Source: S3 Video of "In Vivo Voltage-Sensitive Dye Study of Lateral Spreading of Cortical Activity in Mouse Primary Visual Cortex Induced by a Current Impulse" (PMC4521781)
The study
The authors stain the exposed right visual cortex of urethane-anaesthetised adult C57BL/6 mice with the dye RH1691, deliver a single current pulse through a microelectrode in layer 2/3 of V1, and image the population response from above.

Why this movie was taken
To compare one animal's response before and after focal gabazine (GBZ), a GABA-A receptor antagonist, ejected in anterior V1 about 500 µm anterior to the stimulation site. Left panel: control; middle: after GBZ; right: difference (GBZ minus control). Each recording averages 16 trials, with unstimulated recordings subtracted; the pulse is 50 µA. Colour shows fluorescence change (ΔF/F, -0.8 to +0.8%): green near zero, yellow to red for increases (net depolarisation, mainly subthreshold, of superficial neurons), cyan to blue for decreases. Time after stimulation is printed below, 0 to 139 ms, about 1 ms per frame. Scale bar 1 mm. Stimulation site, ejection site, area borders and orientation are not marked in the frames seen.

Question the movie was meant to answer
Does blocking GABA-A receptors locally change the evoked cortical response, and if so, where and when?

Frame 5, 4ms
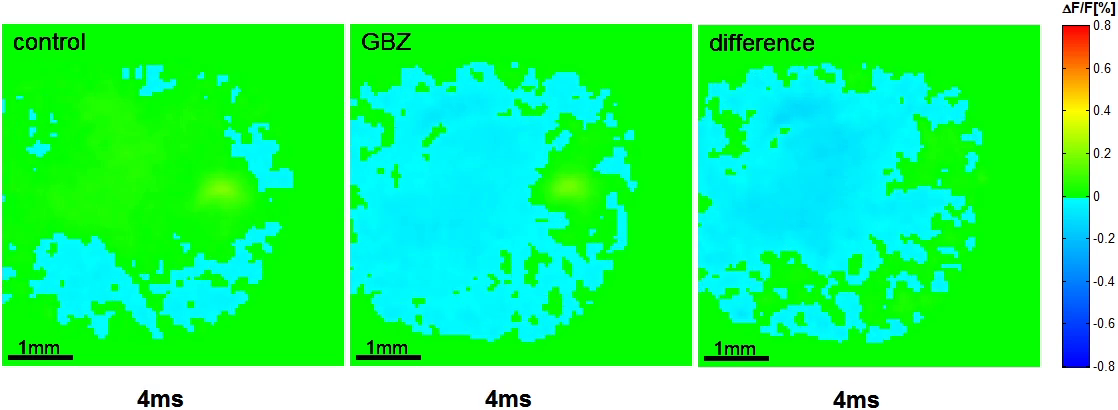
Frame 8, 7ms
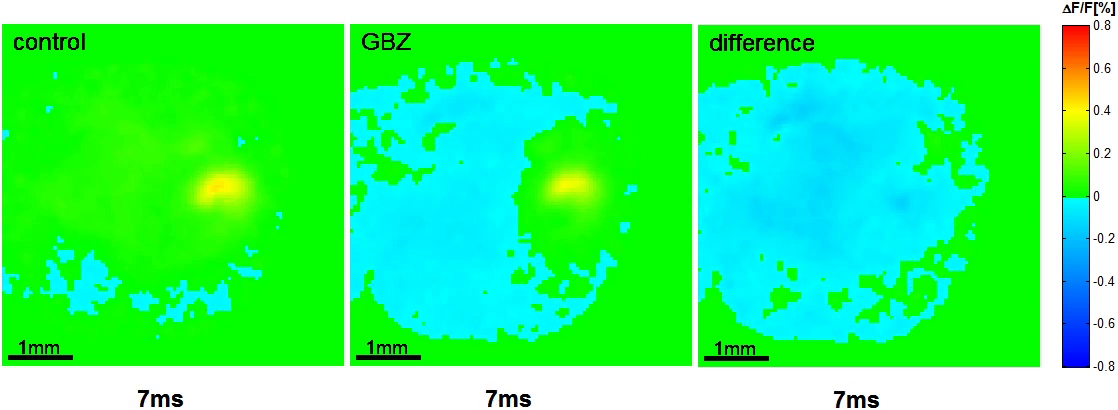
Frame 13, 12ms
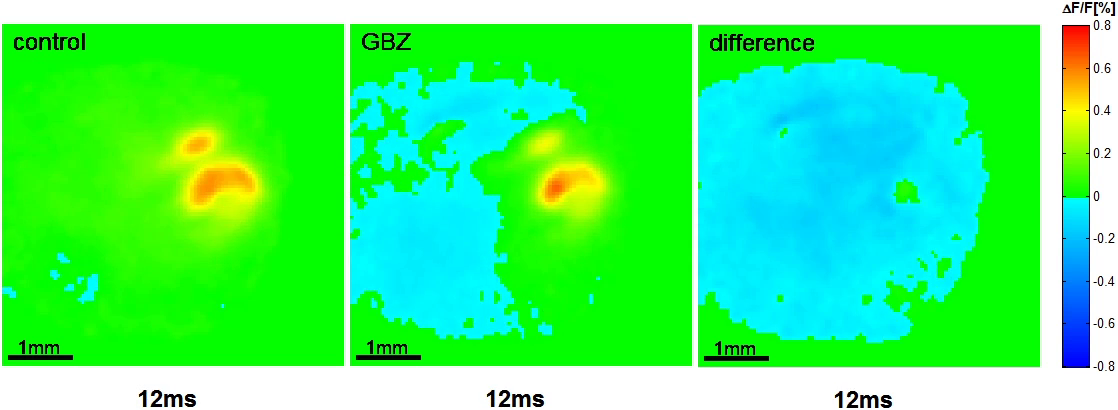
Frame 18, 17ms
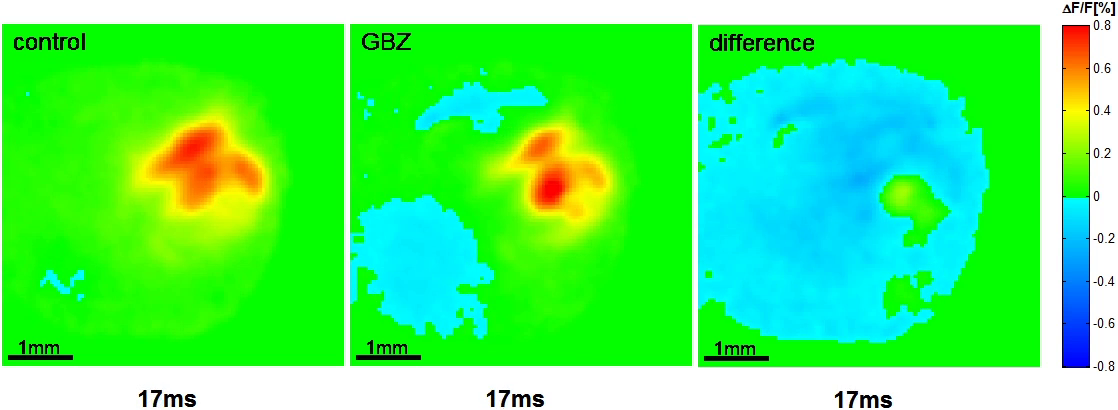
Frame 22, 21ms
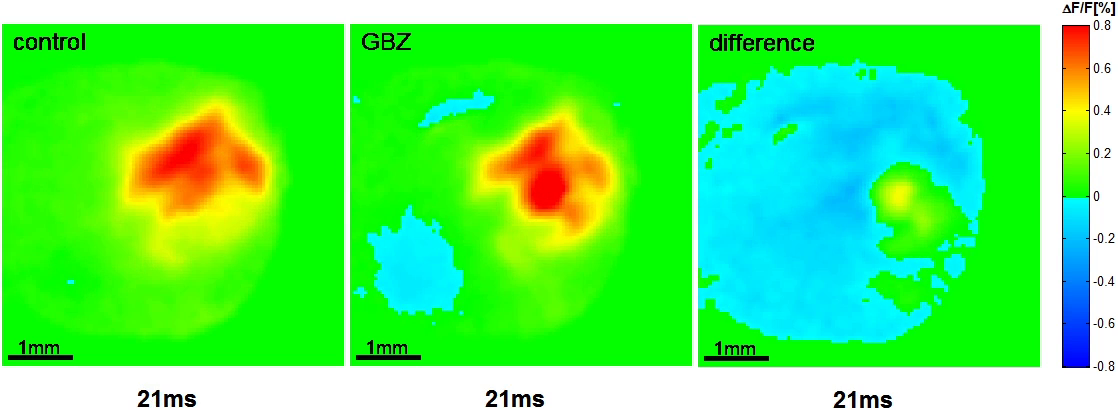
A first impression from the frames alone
The site gabazine later amplifies most appears to be the site it first weakens. Seen: around 6-7 ms a small negative spot, slightly deeper than the broad offset, appears in the difference. By eye it lies within about 0.1-0.2 mm of the place where the gain peaks from 21 ms onward. The sign reverses there between about 10 and 15 ms, while some deeper deficit lingers just beside the new gain. Known: blocking GABA-A receptors alone should not reduce the first EPSPs. Inference: near the drug source, raised spontaneous firing may leave synapses or axons depressed, resting membrane may already be depolarised (less driving force), or horizontal excitation may arrive a little later before recurrent gain takes over. If so, the spot would mark the drug's centre before any amplification. Noise, bleaching or a small tissue shift on the steep flank of the focus are serious alternatives, because the spot is weak.

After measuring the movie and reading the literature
Gabazine site lags slightly before its boost
In the one mouse filmed, the patch of cortex that gabazine later boosts most first responded about 1 to 2 milliseconds later than before the drug, a lag the authors already plot and describe as not consistent among animals.

The tests that would decide the cause could not be run: no single trials, vehicle movie or second gabazine animal is available. What follows rests on 1 of 1 gabazine movie, from one mouse.

A pulse in layer 2/3 of mouse V1 starts a depolarisation that spreads horizontally. Blocking GABA-A receptors nearby should amplify and prolong it. The first reader saw that the place amplified most seemed first to be weakened.

The observation holds in this average. I decoded the colours and checked that GBZ minus control reproduces the difference panel. From about 6 ms a deficit appears on the anterior flank of the focus. At 7 ms it reaches -0.129%, against a field median of -0.043%, about five times the spatial SD of distant tissue. Its centre at 7-9 ms lies 0.08-0.17 mm from the later gain peaks and 0.09-0.20 mm from the ejection circle of Fig 8A. The trace crosses zero near 13 ms and reaches +0.36% at 22 ms.

It is not unique. Two minima on an anterior-lateral stripe, present from 4 ms, are nearly as deep at 7 ms and equal or deeper later. Roughly half of the deficit is a field-wide fall.

It looks like a lag: GBZ crosses low thresholds 1.8-2.3 ms late at the spot, 0.95-1.5 ms after ring subtraction, with almost none at the focus. But raw lags also occur posteriorly, and ring-subtracted lags are larger further anterior.

The cause is untested. Uniform delay or scaling leaves most of the spot; a one-camera-pixel shift of the focus with a 9% loss removes about 70% at 7 ms. That fit recovered known shifts to within one movie pixel, yet the V2L focus gives a different shift, so rigid movement is not supported. A changed focus or a local drug effect both remain. The recovery of an early rise after wash-out in Fig 8C favours the drug; inconsistency among animals speaks against it. Depressed synapses, reduced driving force and delayed input cannot be separated. The two other movies contain no gabazine.

The source already covers this. Fig 8C plots the negative dip, Fig 8B shows lower GBZ values at 10 ms and higher at 20 ms, and the text says early activation was delayed in this case but not consistently among animals. The nearest other paper opened found latency and initial slope almost unchanged under low bicuculline in slices. Only a map of the overlap, in one animal, is added here, so I score it low.

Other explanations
1. Real drug-related lag or weakening of early horizontal excitation near the ejection site (about 30%). For: overlap with ejection circle and gain peak; part of the lag survives ring subtraction; the normalised Fig 8C elimination trace rises early again, like control. Against: not consistent among animals; a slice study saw latency and initial slope almost unchanged in 2 µM bicuculline; ring-subtracted lags are larger anterior of the spot. Synaptic depression, less driving force and delayed spread are all untested.
2. Field-wide baseline difference alone (under 5%): offset plus plane leaves -0.069 at 7 ms, though the field-wide fall is about half of the raw deficit.
3. Uniform delay or uniform scaling (under 5%): they leave -0.053 and -0.052 at 7 ms.
4. Noise or video coding alone (under 5%): about 5 spatial SD over several frames, and the authors' trace from a neighbouring point dips to about -0.1. Against excluding it: no trial variance, and two equal minima elsewhere.
5. Rigid tissue shift: not supported by the differing V1 and V2L fits, but not excluded, since texture registration failed. A shift of the electrode or of the directly activated region remains possible and is part of the best explanation.

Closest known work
PMC4521781 (source, opened): same animal, same negative dip then gain, described as a delay and not consistent among animals. What is left as new is only the map of the dip and its overlap with the gain peak in this one animal. PMC2966408 (opened, passages only): mouse visual cortex slice calcium imaging; 2 µM bicuculline left latency and initial slope almost identical, with slightly larger and slower transients. Same late gain, no early deficit at that dose; different method and preparation. PMC3464489 and PMC2245967 were seen as search results only.

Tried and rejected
My first report said the other deep minimum in tissue at 7 and 9 ms was the spot itself; a check shows that is true at 7 ms but wrong at 9 ms, when it is the anterior-lateral stripe. It also quoted V2L centroids as inconsistent; a direct fit now gives a stable but different shift there. First decoding used wrong colour-bar bounds, redone in a check. Texture registration found no match (r 0.20 at the search edge) and is not counted. Uniform offset, plane, delay and scale models left most of the 7 ms spot. Limited searches found no independent report of an early deficit; this is not proof of absence.

